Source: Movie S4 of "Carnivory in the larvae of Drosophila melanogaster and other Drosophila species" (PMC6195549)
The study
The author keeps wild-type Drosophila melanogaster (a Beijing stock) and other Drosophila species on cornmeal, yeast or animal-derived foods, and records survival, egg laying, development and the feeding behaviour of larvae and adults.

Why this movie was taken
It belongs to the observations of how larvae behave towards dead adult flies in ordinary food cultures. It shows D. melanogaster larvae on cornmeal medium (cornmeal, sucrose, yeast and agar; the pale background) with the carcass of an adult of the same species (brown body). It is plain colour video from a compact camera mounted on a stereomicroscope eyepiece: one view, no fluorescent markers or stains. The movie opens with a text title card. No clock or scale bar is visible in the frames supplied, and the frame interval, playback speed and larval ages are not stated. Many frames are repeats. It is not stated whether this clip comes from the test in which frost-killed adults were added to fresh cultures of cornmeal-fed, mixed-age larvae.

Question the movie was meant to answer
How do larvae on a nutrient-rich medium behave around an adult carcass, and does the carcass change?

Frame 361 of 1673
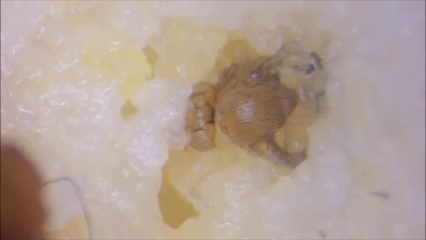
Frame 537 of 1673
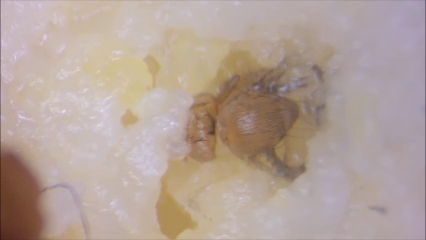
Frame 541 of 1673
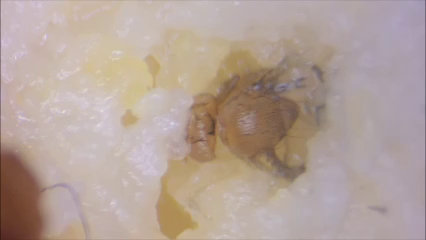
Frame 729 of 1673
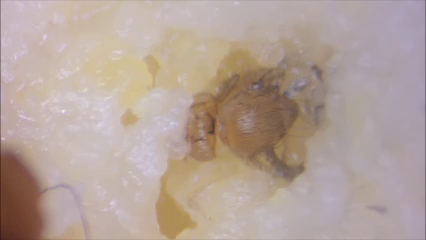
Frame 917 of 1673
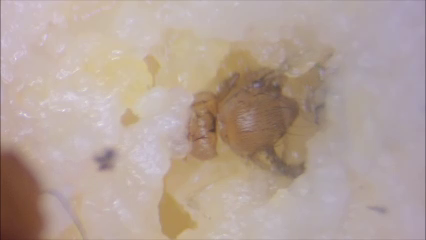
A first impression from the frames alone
Two separate raking bouts hit the same small breach in the thorax, from the abdominal side. Seen: a larval cephalopharyngeal skeleton rakes this edge for most of 349-823, leaves, and the same edge is raked again about 1078-1180, while the rest of the exposed thorax and head is not touched from above. The skeleton always comes from the abdominal side. Known: tanned thoracic cuticle is hard for mouth hooks, while membranes and openings are soft, and flight muscle lies behind this edge. Inference: larvae may empty an adult through its collapsed abdomen and then work forward into the thorax, with cuticle hardness setting the route. An easy tunnel or a microbe-rich pocket could also produce the return.

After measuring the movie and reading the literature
Maggot twice works the same thorax gap
On one dead fruit fly, maggot mouthparts twice reached into the same gap at the rear side of the thorax from the hollow where the abdomen was, which fits ordinary feeding at the open side of a carcass.

What the film cannot test comes first. Whether hard cuticle steers maggots into the thorax would need inert pockets, carcasses opened elsewhere, marked larvae and sectioned thoraces. No chance test was run, because this is one carcass with two bouts.

A dead adult lies back-up in cornmeal food, its head and thorax exposed and a wet hollow where the abdomen should be. A maggot's mouth skeleton is clearly resolved at the rear side of the thorax. After frame 428 the picture is steady to under one pixel. Mouthparts pass beyond the edge of a gap in eight spells in the first bout and two in the second: 48 of 133 and 9 of 41 sampled frames, and none of the other 241. Motion at the edge is about six times that in the interval. Upper scutum, front edge and head stay quiet. In both bouts the approach is from the hollow.

Several results narrow the claim. The tip also swings to the side of the scutellum, and later something moves behind the scutellum tip. The shallow tip positions of the two bouts differ, though the deep ones overlap. The skeleton does not clearly leave: it backs into the hollow, mouthpart-like marks remain, and one advances again from about 940. One larva or two cannot be decided. The gap exists before the bouts and does not measurably change.

The simplest explanation is access. The hollow is where a maggot can sit, and the open rear margin is what it can reach. The neglected back is both hard and out of reach, so its neglect says nothing about hardness alone. A skeleton in plain food at left also disappears and reappears nearby, a weak sign that return needs no breach. Flight muscle behind the gap is expected anatomy, not something seen.

Of four other movies, only S3 shows larvae on carcasses. They lie at opened abdomens and the thorax keeps its outline; no repeated thoracic entry was seen, and one larva sweeps over the thorax outside. The meat movies cannot test it.

The source paper states that larvae break the ventral abdomen, eat viscera, then other parts, leaving cuticle. Its carcass figure, 5c, marks no thoracic route. Earlier work shows larvae eating adult carcasses, with eye pigment in the gut. What is left is a small anatomical detail of a described behaviour.

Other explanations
1. Cuticle hardness sets a forward route into flight muscle. About 15%. For: hard scutum and head are quiet while tips enter a gap. Against: access and hardness are confounded; no muscle is seen; no measurable change at the gap; scutellum edges are approached too; a larva in S3 sweeps over the thorax outside. 
2. A microbe-rich or liquefied pocket is the attractant. About 10%. For: wet pocket; similar raking in plain medium. Against: nothing specific; colour video cannot show microbes. 
3. One larva or several (compatible with all of the above). Several mouthpart-like marks are present at once; not decidable. 
4. Artefact of drift, splice or compression. Under 2%, included in rounding. Registered to under 1 px and skeleton plainly resolved.

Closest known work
Nearest: PMC6195549 (opened), the source: abdomen first, then other parts, cuticle left over. Left as new: only that, on one carcass, mouthparts repeatedly reach into one rear-side thoracic gap. 
PMC4585850 (opened, keyword passages): starved larvae reared on intact adult carcasses take up red eye pigment; adults cannot pierce cuticle. No route through the thorax in those passages. 
PMC6257210 (opened, keyword passages): larvae scavenge carcasses and pupate; concerns infection avoidance. No route in the passages returned. 
PMC7392940 (opened, keyword passages): coordinated larval digging in food; no carcass. 
PMC5584988 (abstract only): larvae in gel mostly dig while feeding. 
The older larval-cannibalism study they cite was not found in searches 27 and 35, so absence from print is not established.

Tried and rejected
Drift or splice: rejected. Insensitive measure at quiet sites: rejected, since it detects movement beside the scutellum tip. Gap widening or darkening: none beyond general dimming. Blob detections as contact counts: withdrawn, the detector also fires in the interval. My earlier comparison of a 2 px return at the gap with a 13 px return in medium: withdrawn, since medians hide two tip clusters and tip and centroid differ. Angular perimeter fractions: not used, the thorax mask was wrong. Chance test over the perimeter: not run; strokes are not independent and n is one carcass. Strokes per second: not given.

